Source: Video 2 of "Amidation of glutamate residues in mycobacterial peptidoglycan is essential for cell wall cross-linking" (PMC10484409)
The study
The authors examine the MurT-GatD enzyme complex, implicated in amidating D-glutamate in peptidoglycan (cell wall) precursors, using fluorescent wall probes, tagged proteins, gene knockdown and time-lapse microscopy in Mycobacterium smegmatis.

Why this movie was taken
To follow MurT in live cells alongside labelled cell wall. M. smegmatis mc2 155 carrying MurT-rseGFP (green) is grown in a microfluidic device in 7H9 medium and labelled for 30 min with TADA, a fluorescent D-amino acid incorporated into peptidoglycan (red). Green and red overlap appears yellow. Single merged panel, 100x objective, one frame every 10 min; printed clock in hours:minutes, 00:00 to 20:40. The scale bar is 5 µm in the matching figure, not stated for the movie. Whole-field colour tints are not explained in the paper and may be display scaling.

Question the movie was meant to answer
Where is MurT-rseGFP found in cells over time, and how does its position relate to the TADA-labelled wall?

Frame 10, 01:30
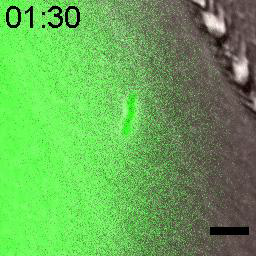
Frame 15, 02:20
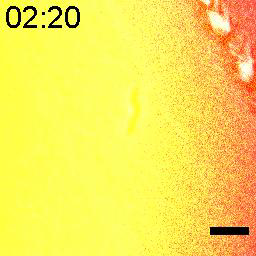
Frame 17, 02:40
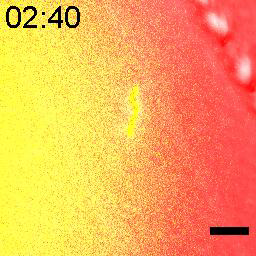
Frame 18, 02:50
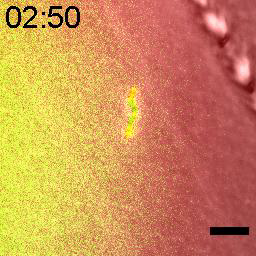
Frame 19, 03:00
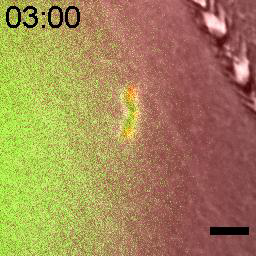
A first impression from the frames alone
TADA-labelled stretches appear longer than the wall added while the probe was present. Seen: from 01:30 to 02:50 the rod gains only about 1.1 µm, from about 5.2 to 6.3 µm, yet the two end stretches measure about 1.8 and 1.4 µm at 03:00, with a further patch at midcell. The label therefore covers roughly three times the length gained, more than modest blur at each edge should add. Known: mycobacterial transpeptidases can exchange fluorescent D-amino acids into existing peptidoglycan. Inference: TADA may report remodelling of subpolar wall, or insertion over a wide subpolar zone, as well as new tip wall. MurT-TADA overlap would then not mark precursor insertion alone. The frame at 03:00 is soft in focus, so the widths are rough.

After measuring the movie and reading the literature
Wall dye also marks older wall near poles
In four growing mycobacterial cells a wall dye marked wall near the poles that was already there as well as new wall, as expected for a dye known to be swapped into existing wall, but the excess over growth was smaller and more variable than threefold.

Mycobacteria lengthen at their ends, so a wall dye given briefly might be expected to mark only the wall built at the tips in that time. The first reader saw end stretches about three times longer than the growth. That factor does not hold; the underlying point, that the dye marks wall already in place, does.

What speaks against the reader comes first. The dye stayed longer than assumed: the field is saturated red from 01:40 to about 02:40 and the colour lingers, although the legends say 30 or 15 min. The rod grew 1.1 µm over the reader's window but 1.88 µm by dye clearance. In sharp frames the bands are 1.51 and 1.12 µm, so the excess here is 1.4-fold, or up to 1.75 just after clearance. In Videos 3 and 4 it is only 1.03 to 1.14; Video 1 gives 2.1-2.3 but its red is clipped. No movie opened removes L,D-transpeptidases or uses a dipeptide probe, so the cause cannot be tested here.

Two other measurements do not depend on that ratio. The span between the inner band edges is shorter than the whole cell before labelling in 4 of 4 cells, by about 1.4, 2.8, 0.8 and 0.9 µm, assuming net growth only at tips and septum. In Videos 3 and 4, a second dye given after the first was washed out overlaps the first band by about 1 µm at 4 of 4 poles in 2 cells; the same bands are nearly dark in that colour beforehand. New label therefore enters wall that is already there.

The reader's second option, net insertion over a wide zone, is disfavoured. After washout the tips are dark at 8 of 8 poles and the bands do not lengthen significantly. A zone of 0.5 µm or more would leave long bands and labelled tips. Some bands shorten, most in Video 1, probably as label dims; this is unproven.

Exchange fits, but insertion without expansion fits equally well, and the second dye can enter by both routes. The choice rests on published work. García-Heredia et al. showed that TAMRA-type D-amino acids enter mainly by exchange and that expansion is polar. Baranowski et al. showed a sidewall gradient after a 2-min pulse. The source paper itself says these dyes enter existing wall through L,D-transpeptidases and already reads sidewall MurT-TADA overlap as remodelling, without measuring the bands. The finding is ordinary; only the single-cell numbers are added.

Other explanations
1. All label is new wall, with long exposure and fast growth. Allowed by the length sums in Videos 3 and 4 and by the lower pole here (model 1.12 µm at doubled pulse rate); contradicted by HADA inside the TADA band (4 of 4 poles) and by the shortened inner span (4 of 4 cells). About 12%.
2. Net insertion spread over a wide subpolar zone (reader's second option). Zones of 0.5-0.8 µm predict bands of 1.9-2.7 µm and tips at 45-78% of peak after chase; a 0.3 µm zone leaves 22-31%. Seen: 1.1-1.5 µm and 7-8% here, dark tips at 8 of 8 poles. About 5%. The model was fitted to this movie's rates only.
3. Blur, soft focus, clipping, colour subsampling. These inflate f19 and Video 1, but sharp unclipped frames here keep about 1.5 and 1.1 µm. Under 10% as the whole cause.
4. Precursor insertion without expansion. Fits every measurement as well as exchange does; HADA enters by both routes, so the HADA overlap cannot separate them. About 15-20% as the main route.

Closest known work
Nearest: PMC6191288 (García-Heredia 2018), passages opened, checks. Same: in M. smegmatis TAMRA-D-amino acids enter mainly by LDT exchange, HADA-type by both routes, dipeptides mark precursors, and a 15-min pulse-chase shows expansion only at the poles although the sidewall labels. Different: population profiles, no band-to-growth ratio, shorter chase.
PMC6231781 (Baranowski 2018), passages opened, a check. Same: 2-min FDAA pulse gives a sidewall gradient, mainly LDT-dependent; two-colour pulse-chase shown. Different: no length bookkeeping.
PMC10484409 (source), opened: states the exchange.
PMC5596344 (Botella 2017), abstract only, a check.
Left as new: only the single-cell numbers.

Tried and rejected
Frames 11-17 for TADA profiles (red saturated). Frame 20 length (midline broke, 3.59 µm). Frame 19 widths (soft focus). First insertion-zone model in a check (grid artefact), replaced by a check. Video 1 band length as a number (clipped over about 2 µm). Half-maximum HADA edges before HADA was given are meaningless because signal is about 10; only intensity is used as the control. HADA edges at single frames scatter (overlap 0.32-1.31 µm), so medians of 9 frames are given. 'Threefold' excess: rejected as a general figure. Claim that the inner edge is always graded: dropped (Video 3).

